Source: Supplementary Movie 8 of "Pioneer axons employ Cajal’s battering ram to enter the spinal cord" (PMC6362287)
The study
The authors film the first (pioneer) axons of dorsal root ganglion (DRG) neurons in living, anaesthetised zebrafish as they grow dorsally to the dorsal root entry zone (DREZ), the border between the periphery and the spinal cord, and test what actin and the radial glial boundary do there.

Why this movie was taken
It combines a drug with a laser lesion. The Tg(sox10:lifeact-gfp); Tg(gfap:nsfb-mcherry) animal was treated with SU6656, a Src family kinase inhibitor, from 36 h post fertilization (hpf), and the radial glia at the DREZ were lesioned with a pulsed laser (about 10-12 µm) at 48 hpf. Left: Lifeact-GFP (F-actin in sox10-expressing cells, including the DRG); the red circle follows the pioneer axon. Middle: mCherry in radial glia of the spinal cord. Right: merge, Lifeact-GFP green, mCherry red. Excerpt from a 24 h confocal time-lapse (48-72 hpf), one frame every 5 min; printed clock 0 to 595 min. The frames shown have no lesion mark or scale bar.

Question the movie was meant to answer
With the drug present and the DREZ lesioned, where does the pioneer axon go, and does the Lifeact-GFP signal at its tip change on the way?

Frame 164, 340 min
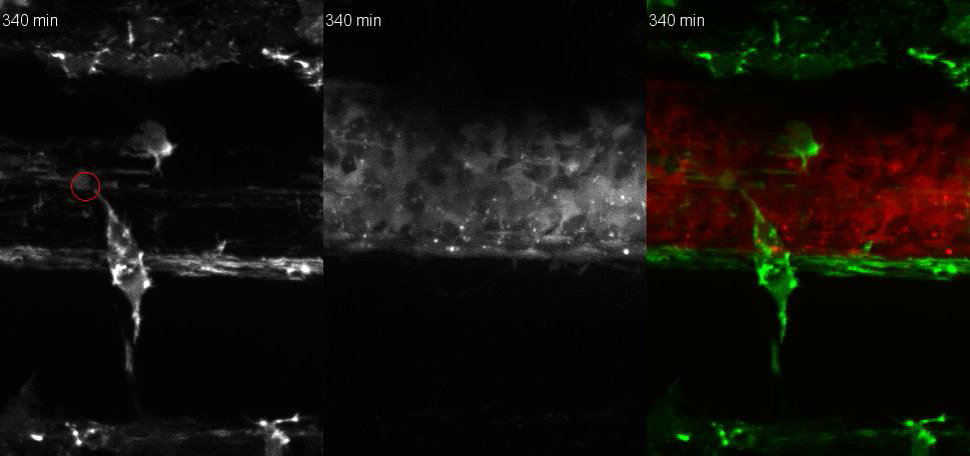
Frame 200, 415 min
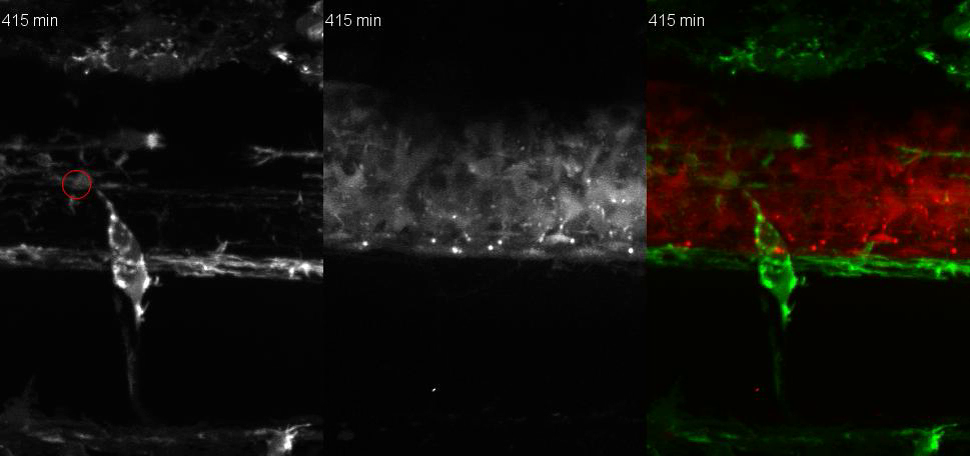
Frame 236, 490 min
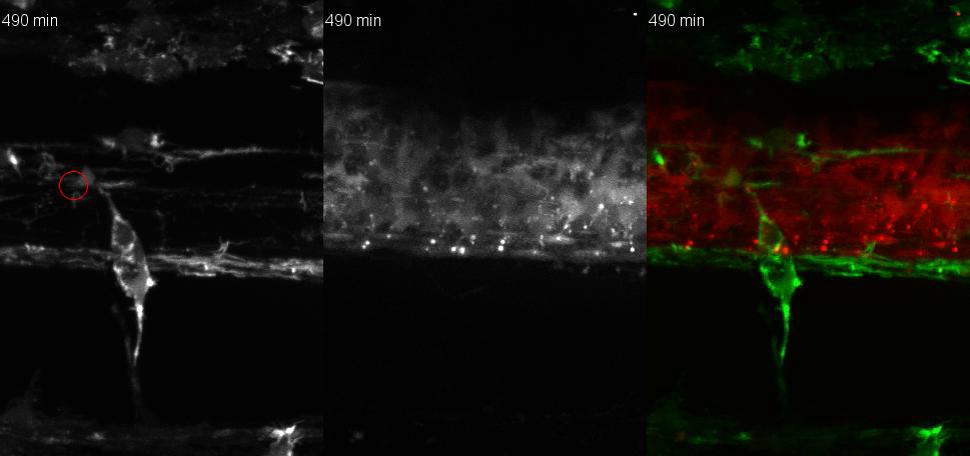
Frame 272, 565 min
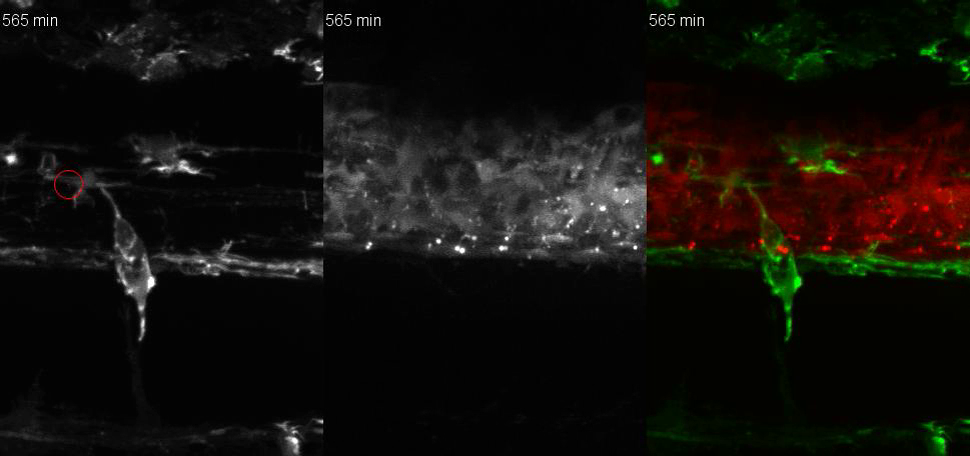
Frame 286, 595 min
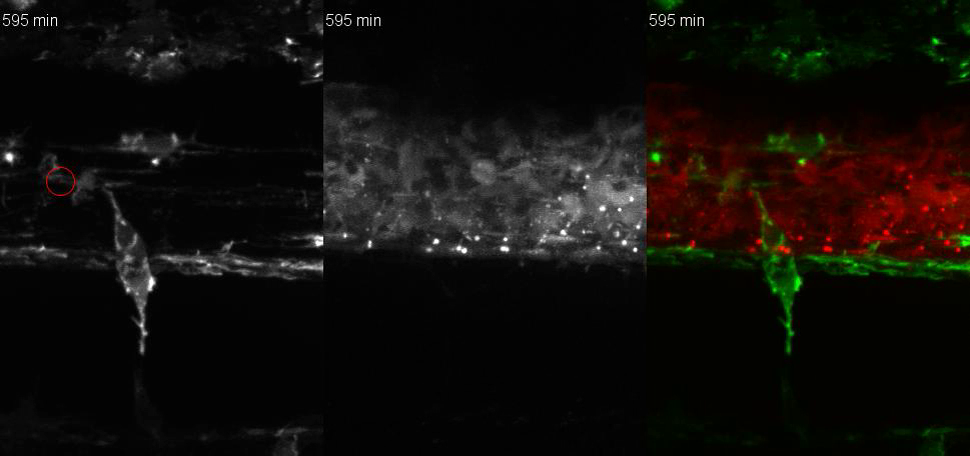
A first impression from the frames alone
The migrating branched cell lays an F-actin plate against a radial glial cell that brightens and rounds. Seen: the branched cell rounds at about 540 min, then builds a bright ventral F-actin plate with short spikes by 560 min. The plate lies against an mCherry-positive cell that becomes brighter and rounder through 575 and 595 min, and it then reduces to one knob still touching that cell. This is the strongest local actin build-up in this cell late in the movie, and it matches the rounding cell in place and time. Inference: the branched cell may be starting to engulf a dying radial glial cell, touching or responding to a glial cell rounding for mitosis, or pushing on it. An oligodendrocyte-lineage cell dealing with a compromised radial glial cell near a lesioned boundary would be unusual. The order of events and contact in depth are unresolved.

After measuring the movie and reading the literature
A branched cell's actin meets a rounding cell
In one event in one fish, a branched sox10-labelled cell (probably an oligodendrocyte precursor) builds actin where it overlaps a glial-reporter cell that is rounding up and growing in outline, which looks more like a cell preparing to divide than one being eaten, although neither a division nor true contact in depth can be seen.

This report rests on one pair of cells in one fish. What it most needs, depth and outcome, is missing: the movie is a projection and stops at 595 min.

What is seen is real. A flat glial-reporter cell brightens from 545 min and becomes a ball, its area growing from 160 to about 445 pixels. From 555 min the branched cell's Lifeact gathers into a spiky plate over its upper part, peaks near 575 min and ends as one knob. Drift and splicing do not explain it. After bleaching correction none of 1,560 earlier position-windows matches this actin level, and no other of 1,456 position-windows shows such an mCherry rise. This counts against pure coincidence, though the event was chosen after looking; without correction, 4 of 15 earlier windows had actin as strong somewhere.

Eating is poorly supported. The target grows, actin on its rim falls to about 50 degrees, and red signal inside the branched cell does not rise. The branched cell as cause is also weak: mCherry leads the plate by two frames, and earlier actin here or elsewhere did not predict brightening. Against this, thin processes arrived from about 500 min, before the rounding.

In Movie 3, with no lesion or drug described, one glial-reporter cell rounds with no sox10 cell beside it. A dark centre and then a dark band suggest mitosis, but it later leaves bright remnants, so death remains possible. Rounding therefore does not need this neighbour. How often glial cells round was not counted. In the main movie, a second compact bright body attracts almost no sox10 signal, except briefly at 135 min.

I favour ordinary rounding, probably before division, meeting a very active, probably oligodendrocyte-lineage cell (about 60%). Mitosis, identity, contact and cause are inferred.

The source paper's Figs. 3, 4 and 7 and Supplementary Figs. 4 and 5 concern axon entry, actin at the growth cone and glial signal at the entry zone; none shows this pair. The nearest paper opened, PMC9207214, shows oligodendrocyte-lineage cells contacting the entry zone with the same reporter. Non-apical mitoses are known in this tissue. What would be new is an actin response to a rounding glial cell; I found no report of it, but one event without depth or outcome supports it at only about 13%.

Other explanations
1. Early engulfment of a dying glial cell, about 8%. For: strong coincidence in time and place. Against: target expands, coverage falls from 200-260 to 50 degrees, no cup; red inside the branched soma does not rise (30.2 at 520, 27.3 at 590, 29.1 at 595; same-height cord 33-35). The excerpt may end before uptake.
2. Glial cell swelling or dying with incidental contact, about 15%. For: mCherry puncta accumulate; the Movie 3 cell ends in remnants; a second compact bright body in this movie shrinks irregularly from 135 to 70 px over 0-285 min. Against: this cell grows and stays smooth.
3. The branched cell triggers or pushes the rounding, about 7%. For: thin processes at the site from about 500 min. Against: earlier actin in this neighbourhood (0, 240 and 340 min) without rounding, r = 0.038 elsewhere, and the Movie 3 cell rounds alone.
4. Different depths or a focus change, about 10%. For: projection only. Against: the outline with its bright corner is traceable into the round cell.
5. Drift, bleaching, splice or saturation: rejected.

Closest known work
PMC9207214 (opened, keyword passages) is nearest: same laboratory, same sox10 Lifeact line, 48-72 hpf, SU6656 and lesions; oligodendrocyte-lineage cells migrate dorsally and contact the DREZ after axon entry. Left as new: actin at a rounding glial-reporter cell, not found in the passages read.
PMC5356445 (opened, keyword passages): non-apical progenitor mitoses in zebrafish spinal cord, 24-72 hpf, a minority of divisions and rare at 72 hpf. Makes mitosis plausible; no glial neighbour studied.
PMC10820749 (abstract only): zebrafish Muller glia form phagocytic cups on dying cells; no cup closes here.
PMC9889886 and PMC9534756 (abstracts only): mouse oligodendrocyte precursors ingest axons and synapses, not whole glial cells.
PMC4181976 (abstract only): zebrafish oligodendrocyte precursor processes retract on contact with motor exit point glia; different partner.

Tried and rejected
Splices, drift, panel misalignment, bleaching and saturation do not explain the event. A generic blob score was captured by bright ventral puncta and not used. The first segmentation of the second compact body failed through a wrong position and threshold; a half-maximum version worked. That body was mostly without sox10 signal within 6 px (4-27 grey levels), with one exception of 64 at 135 min. Rim arcs of 200-260 degrees at 555-570 min were not read as a cup, because the plate lies over the mask in projection. No systematic count of all rounding glial cells was achieved, so the base rate of rounding is unknown. Movie 5's glial patches were too irregular to call rounding. Movies 1, 2 and 6 lack the reporter pair.

